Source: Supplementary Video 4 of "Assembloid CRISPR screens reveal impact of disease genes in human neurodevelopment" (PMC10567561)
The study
The authors use organoids and assembloids grown from human induced pluripotent stem cells, with CRISPR gene deletion, to ask which neurodevelopmental disorder genes matter for making cortical interneurons and for their migration. LNPK encodes an endoplasmic reticulum (ER)-shaping protein.

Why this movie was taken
To compare the ER in live moving cells with and without LNPK. Subpallial organoids carrying SEC61B-mEGFP (an ER label, shown in grey) were fused with unlabelled cortical organoids. The text ties this movie to imaging on the subpallial side. Top panel: Cas9-CTL (cells given Cas9 protein alone). Bottom panel: LNPK KO. Confocal, 20x objective; methods give 10 min per frame. The printed clock runs from 00:00 to 03:40, read as hours:minutes. Scale bar 10 µm. A yellow triangle marks the followed cell (triangles mark the nucleus in the paper's related stills); numbers above each panel appear to index its successive positions.

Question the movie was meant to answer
How do the ER and the cell body behave over time in a moving cell, and does this differ between control and LNPK KO?

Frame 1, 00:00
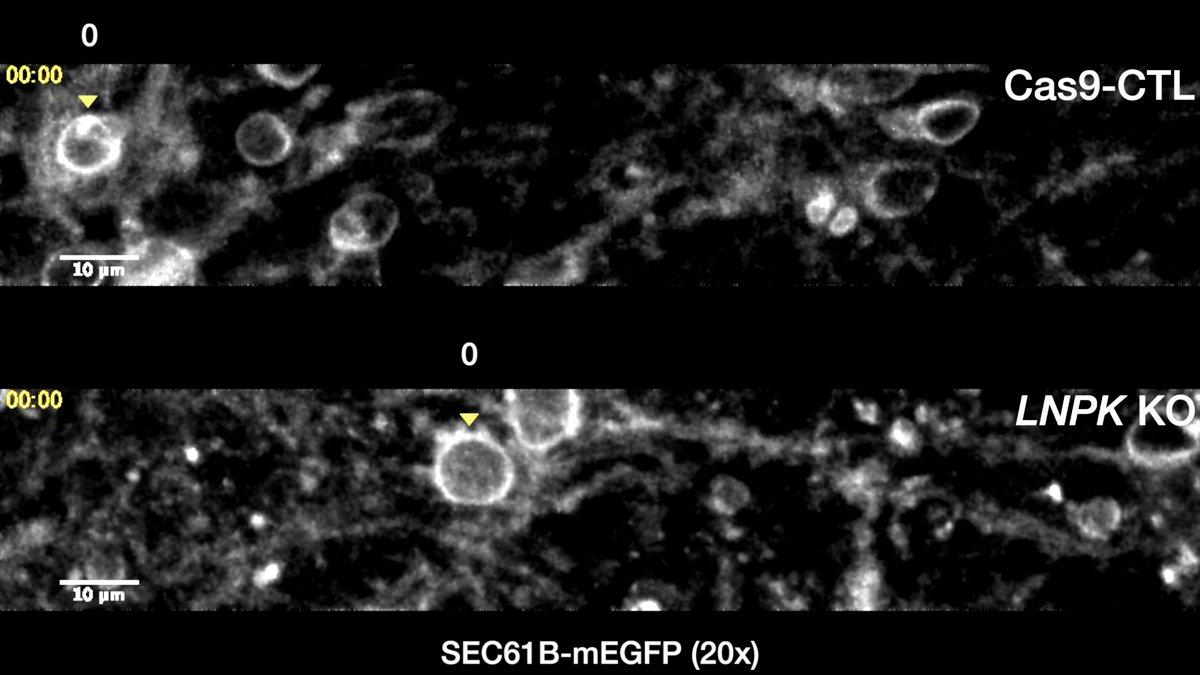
These are human forebrain cells on the subpallial side of an assembloid, where newborn interneurons begin travelling toward cortex. SEC61B belongs to the translocon that feeds new proteins into the ER. Because ER membrane is continuous with the outer nuclear envelope, the label outlines each nucleus as a ring and fills the cytoplasm and processes more faintly.

In other work, migrating interneurons move in jumps: a leading process extends, organelles including centrosome and Golgi advance into a swelling ahead of the nucleus, and cytoskeletal motors then bring the nucleus forward. LNPK stabilises the three-way junctions of the tubular ER network, so its loss could disturb how ER is arranged or carried forward during such a jump. The movie can test this, although junctions are too fine to resolve here.

Both followed cells are at their starting position, so neither has yet shown movement. The control nucleus is a rounded ring about 8 µm across with extra ER concentrated along its upper edge. The knockout nucleus is rounder, about 10 µm across, with a continuous envelope and a modest ER thickening at its upper left. Knockout cells therefore still build perinuclear ER. A neighbouring nucleus lies close against it, and labelled processes run nearby, but their owner is unclear in this crowded tissue.

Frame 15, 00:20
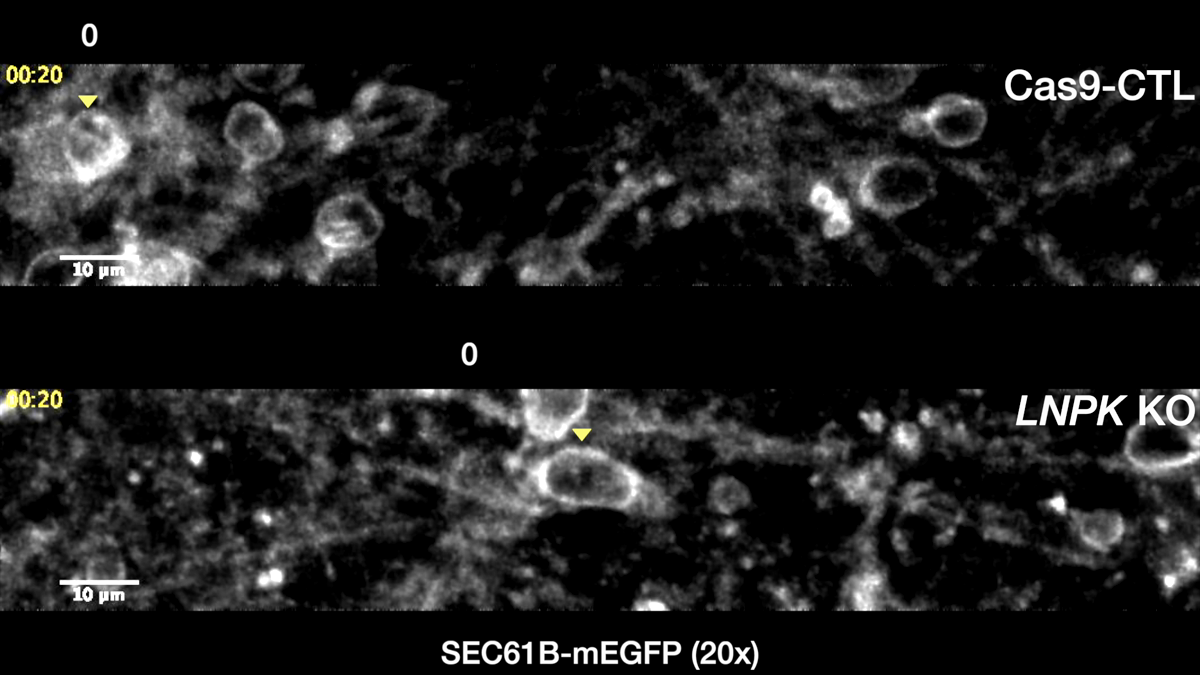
The LNPK knockout cell is making a nuclear jump: its nucleus advances about 14 µm in 20 minutes, roughly 6 µm in the first ten and 8 µm in the second. It becomes pear-shaped with its narrow end forward while passing close under the neighbouring nucleus, then an oval about 12 by 7 µm. That deformation fits a nucleus pulled from the front, pushed from behind or squeezed through a tight gap; motors and actomyosin are not labelled, so these cannot be separated.

Its perinuclear ER first thickens at the rear, then thins there, while a tapering ER-filled zone lies just ahead, probably the base of the leading process. The envelope stays continuous, so this cell can move its nucleus without LNPK.

The control nucleus barely moves, but its densest ER shifts from the upper edge to the lower right. This could be ER repositioning before a jump, or cell rotation or a focal change. One cell is jumping and one resting, so no genotype difference follows yet.

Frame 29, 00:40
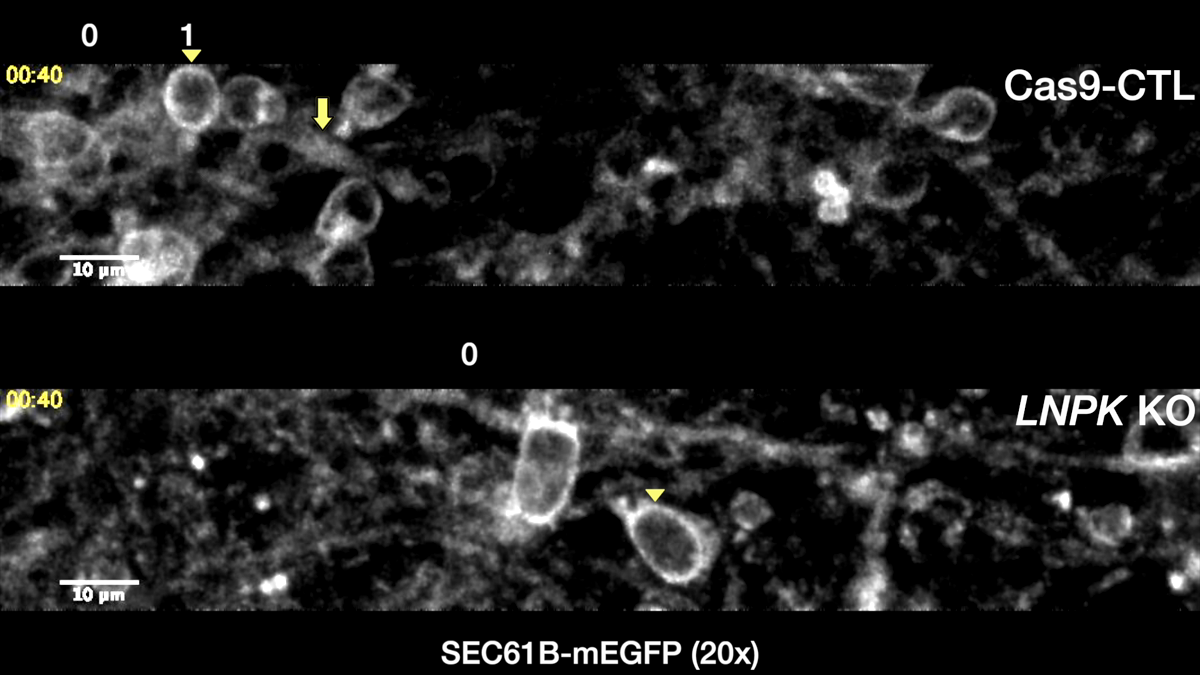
The control cell has now made its own nuclear jump. Going by the authors' mark, its nucleus lands about 13 µm away by 00:30, then stays nearly still and smoothly round to 00:40. A similar nucleus near the start makes identity depend on that mark. The jump goes rightward and slightly up, only partly matching the earlier lower-right ER shift. At 00:40 the arrow picks out a diffuse ER-rich stretch about 16 µm ahead with no nucleus in it, probably ER advancing into the leading process before the next jump, though neighbours' processes overlap it.

The LNPK knockout nucleus moves another 13 µm or so over 20 minutes, entering the side where ER tapered ahead, which supports a leading-process base there. It bends into a bean with ER at both ends, then relaxes to an egg shape with an ER tail behind and a thicker crescent on its right flank. Loss of LNPK therefore does not stop this cell moving; its advance is more gradual than the control's single step, but one pair shows no genotype effect.

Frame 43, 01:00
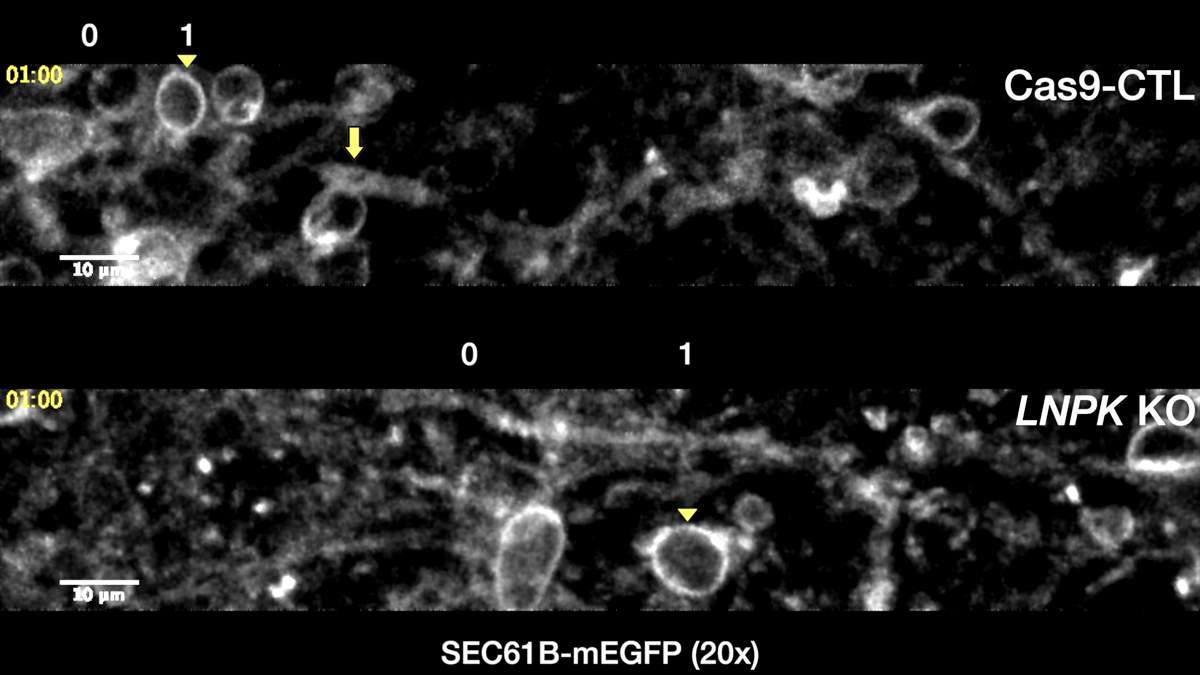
Both followed cells are now between nuclear jumps, and they hold their ER differently. The control nucleus stays within about 1–2 µm of its landing spot and remains smoothly oval. The arrowed ER-rich stretch advances about 5 µm and condenses into a denser band, widening its distance from the nucleus from roughly 17 to 23 µm. This supports ER moving into the leading process while the nucleus waits, probably carried by microtubule motors. An unbroken link to the marked cell is not visible, so ownership rests on the authors' arrow.

The LNPK knockout nucleus slows to about 3 µm, then nearly stops. It rounds up as its ER tail shortens, suggesting that pulling or squeezing has eased. Its ER stays close, first as a thick cap, then as two opposite shoulders, with no comparable detached ER patch ahead. That hints at a difference, but a process outside the focal plane would be missed. A neighbouring knockout nucleus shifts about 11 µm sideways, so movement continues around it.

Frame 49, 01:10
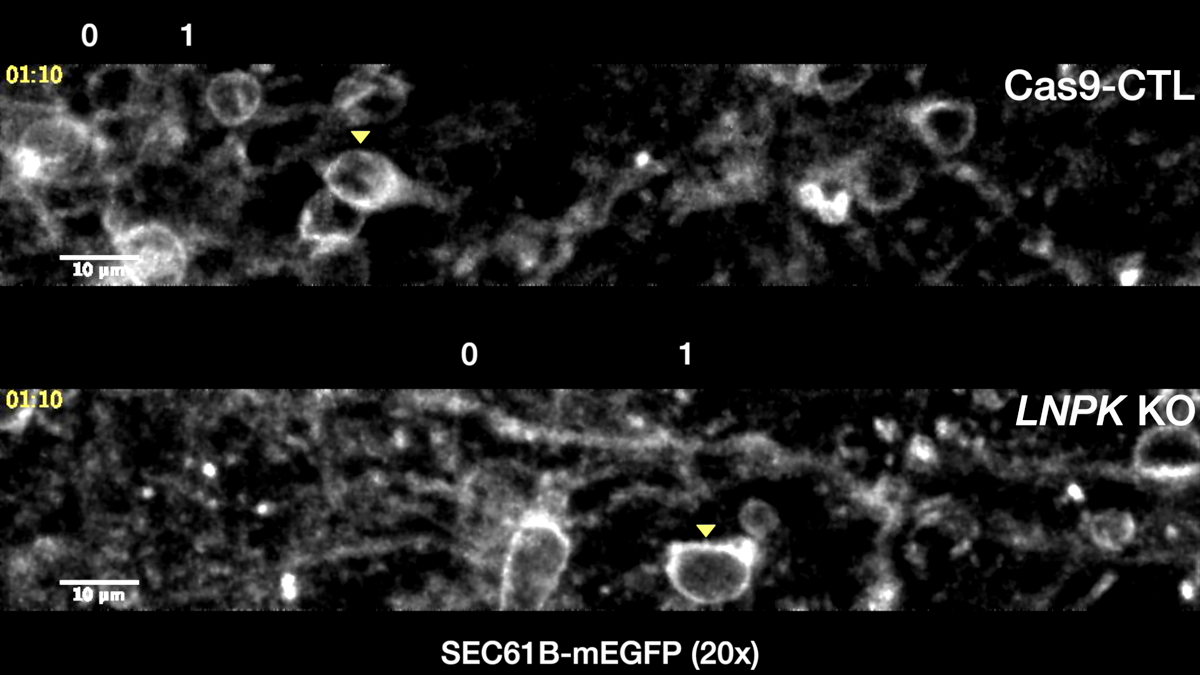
The control cell completes the jump that its ER appeared to prepare. Going by the authors' mark, its nucleus travels about 25 µm in ten minutes and lands where the arrowed ER-rich band lay at 01:00. This strengthens the reading that the band belonged to this cell, with ER moving into the leading process first and the nucleus following. ER now fills a cone at the nuclear front that tapers into a process, so ER remains ahead after the jump. Motor pulling on the nucleus or actomyosin pushing from behind could each produce this. The transit itself fell between frames. The marked cell's old place is now empty, but a similar nucleus beside it keeps identity dependent on the mark.

The LNPK knockout nucleus creeps only about 2 µm relative to the tissue around it. It flattens to roughly 10 by 7.5 µm as its ER gathers along the upper edge and into a thick forward corner. That corner may be the start of an advance into a process, but the ER still hugs the nucleus, with no detached patch ahead in this plane.

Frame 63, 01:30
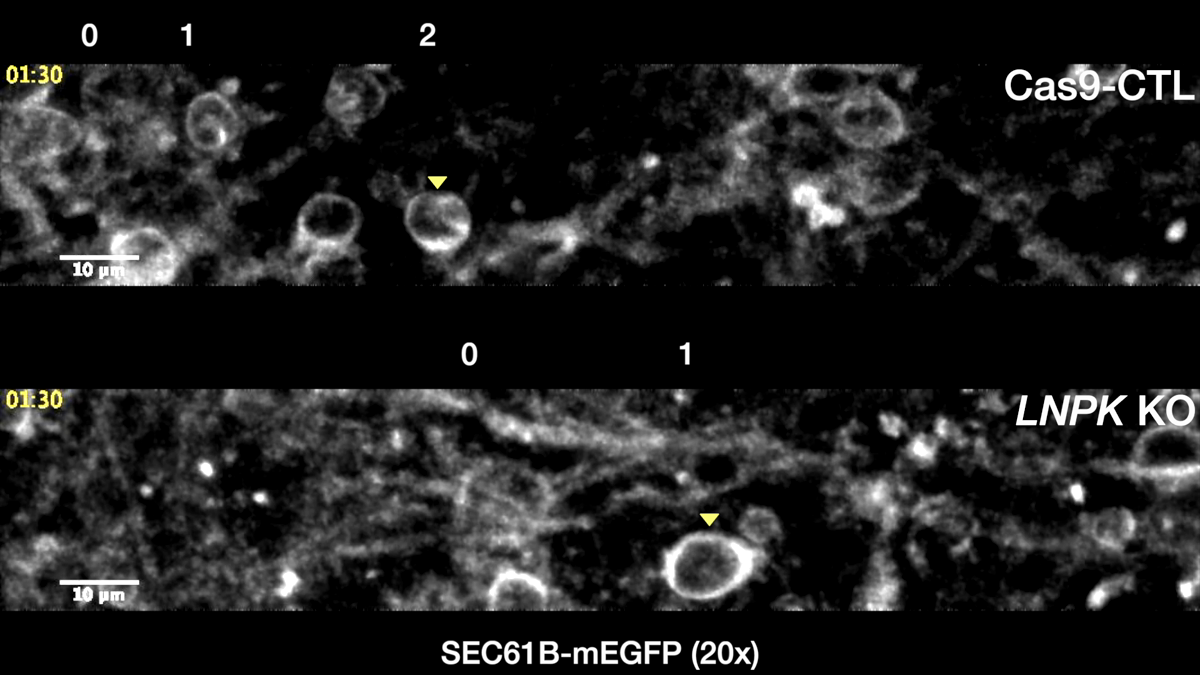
The control cell makes another nuclear jump, then rests, while the LNPK knockout cell stays paused. By 01:20 the control nucleus has moved about 9–10 µm into the space its ER cone occupied at 01:10, again putting ER in front before the nucleus arrives. It then rounds up and moves only about 2 µm more. The cone gives way to a compact ER cap, first at the front and then along the lower edge, so the ER has probably been drawn back around the nucleus, though cell rotation or a focal change could look similar. An ER-rich strand lies ahead, but its owner is unclear.

The knockout nucleus shifts by less than 1 µm overall and becomes rounder. Its thick forward ER corner shrinks to one of two opposite shoulders, and it has not yet led to an advance. ER hugging the nucleus now appears in both cells, so this state alone does not distinguish the genotypes. A neighbouring knockout nucleus slides partly out of view, so movement continues around the paused cell.

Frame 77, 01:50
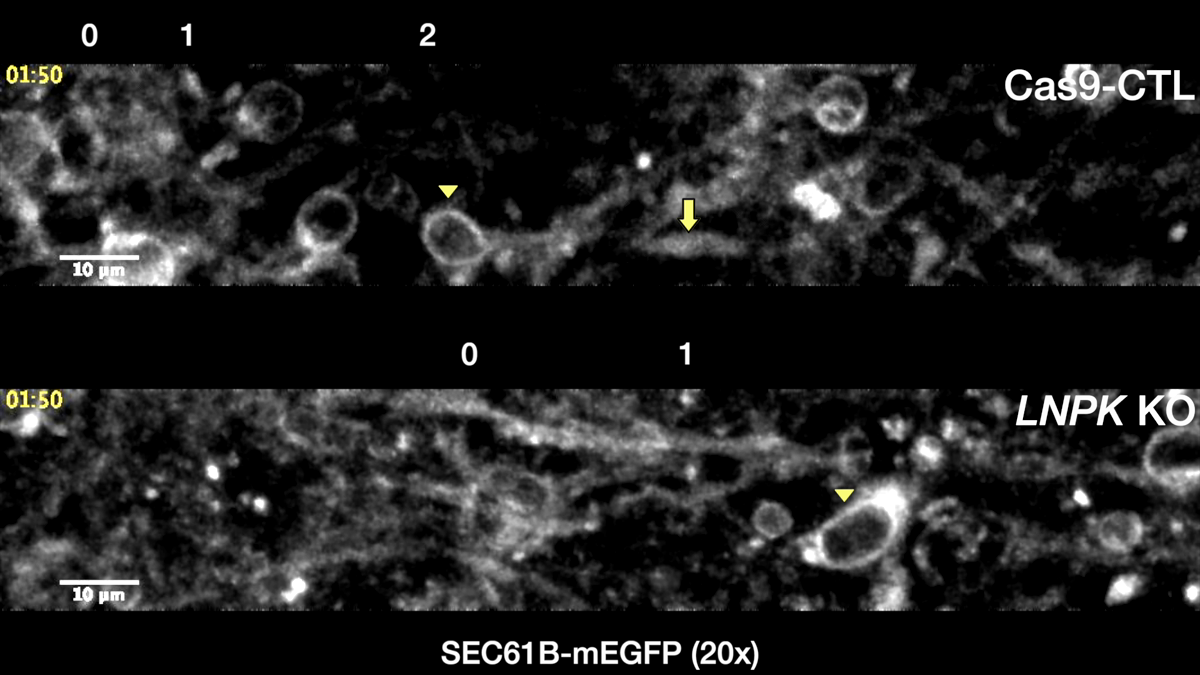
The roles reverse: the LNPK knockout cell jumps while the control cell waits and sends ER ahead. The knockout nucleus advances about 9 µm, then 10 µm. At 01:40 it stretches to roughly 14 by 7 µm as it slides under a small round neighbour, with dense ER behind and a narrow front. By 01:50 it is shorter and the densest ER caps its front, leaving a small knob behind. A tight gap, pulling or rear contraction could each deform it this way. The jump starts on the side of the forward ER shoulder, so ER loading there may have prepared it. The front cap lies over a diffuse ER patch that has stood fixed in the tissue since the start, and signal there rises only by about half when the cell arrives, so the cap belongs to this cell only in part.

The control nucleus drifts about 3 µm, mostly early, and loses its thick ER cap. The arrowed ER-rich spindle moves from about 25 to 30 µm ahead, into a spot that was dark until 01:40. It is therefore newly arrived ER, repeating the pattern before the 01:10 jump, though no unbroken link shows it belongs to this cell.

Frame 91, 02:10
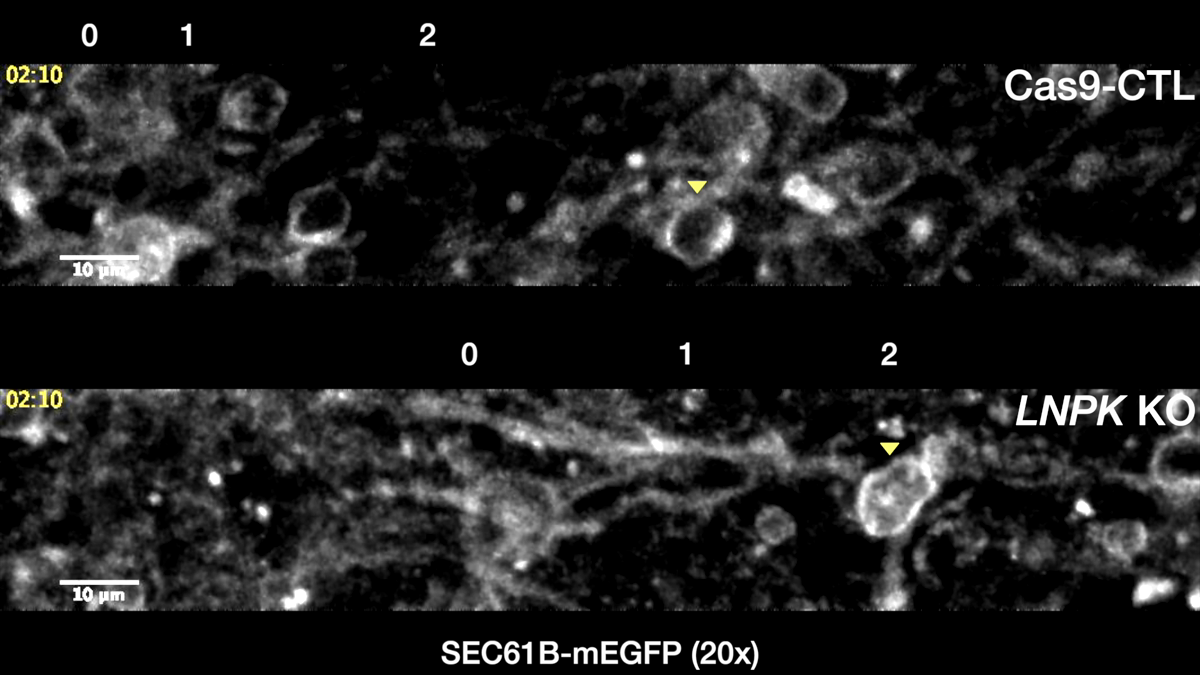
The control cell makes another long advance, and its nucleus again settles where ER had gone first. It travels about 13 µm, then 18 µm, close to the distance it covered between 01:00 and 01:20, and lands on the site of the arrowed ER spindle. While the nucleus approaches, that ER stays in place and shortens into a compact patch, suggesting the front is held while the cell body catches up. The departure site is left empty, which strengthens both cell identity and ownership of the ER patch. The nucleus ends rounded, with ER gathered on its front and rear flanks. Nuclear pulling or rear contraction could drive this.

The LNPK knockout cell finishes its jump, slowing to about 5 µm and then 2 µm. Its nucleus moves into the space held by the front ER cap, which thins to a rim. ER still rises from the forward corner, but it runs into a bright ER spot that has stood fixed in the tissue since the start, so how much of it belongs to this cell is unclear. The nucleus then shortens and rounds; signal across its interior probably means a slice grazing the envelope. ER lies ahead of the control nucleus before it moves, while ER at the knockout front reaches little beyond the nucleus.

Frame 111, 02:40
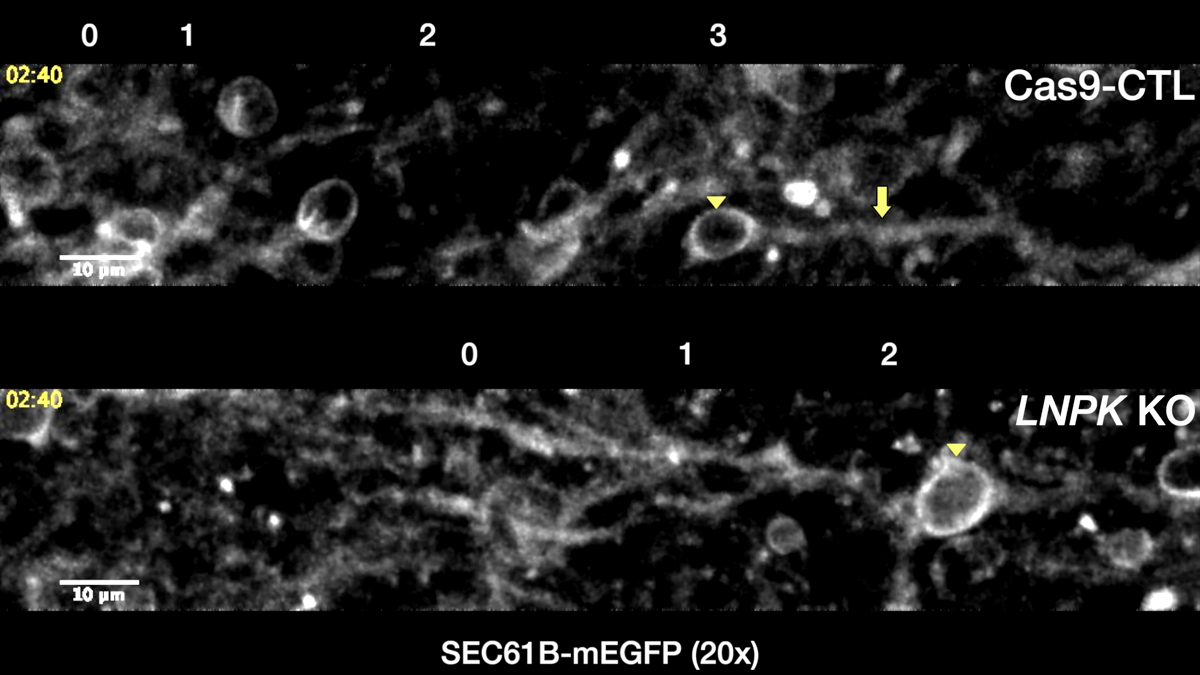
The control cell is between jumps again and fills its leading process with ER, while the LNPK knockout cell pauses and then takes a short step. The control nucleus drifts about 2–3 µm, mostly early, and its flank ER thins. By 02:20 ER tapers from its front into a process. The arrowed ER-rich stretch goes from about 12 to 21 µm ahead by 02:30, then holds there as a diffuse strand continuing well beyond. This nearly continuous link is the best evidence so far that the forward ER belongs to this cell, probably carried or stretched along microtubules.

The knockout nucleus barely moves to 02:20, shifts about 2 µm, then advances about 6 µm by 02:40 and rounds. It moves past its forward ER corner, beneath the fixed ER spot that the corner had met, and this spot now looks like a knob on its upper edge. The step therefore does not run along the corner's direction, and ER loading before it cannot be claimed. Its interior darkens, supporting the earlier grazing-slice reading. Faint ER lies ahead, of unclear ownership.

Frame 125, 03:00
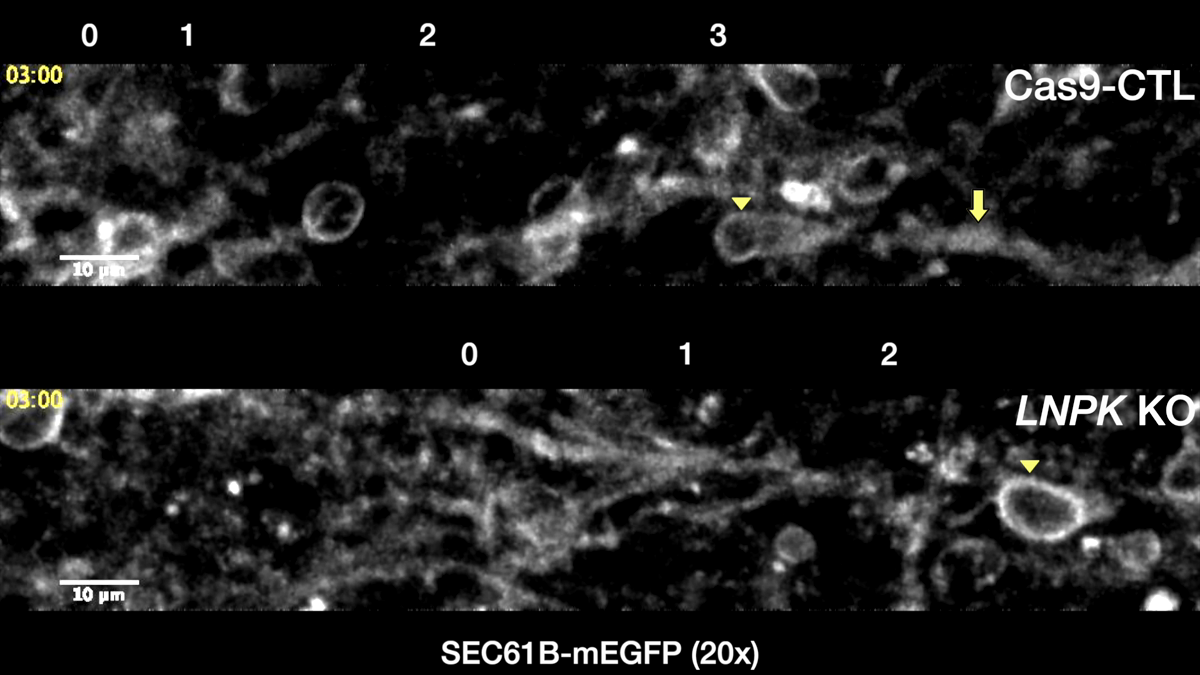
The control cell pushes its ER further ahead while its nucleus waits, and the LNPK knockout cell pauses, then jumps. The control nucleus creeps about 3 µm, while the arrowed ER goes from about 21 to 30 µm ahead, mostly by 02:50, and the strand seen at 02:40 gathers into a broader swelling. The link between them thins almost to a gap, then ER builds into a long cone at the nuclear front by 03:00. This resembles the state before earlier jumps, probably with ER carried forward along microtubules.

The knockout nucleus hardly moves to 02:50, but ER gathers into a short cone at its front. By 03:00 the nucleus has advanced about 9 µm into that space and flattened to an oval, trailing a thin strand and keeping a small ER tip ahead. This cone faces the direction of travel and moves with the cell, so it is the clearest case of front loading without LNPK, but it stays close to the nucleus. The ER knob above the departure site stays behind, as expected of a fixed tissue feature.

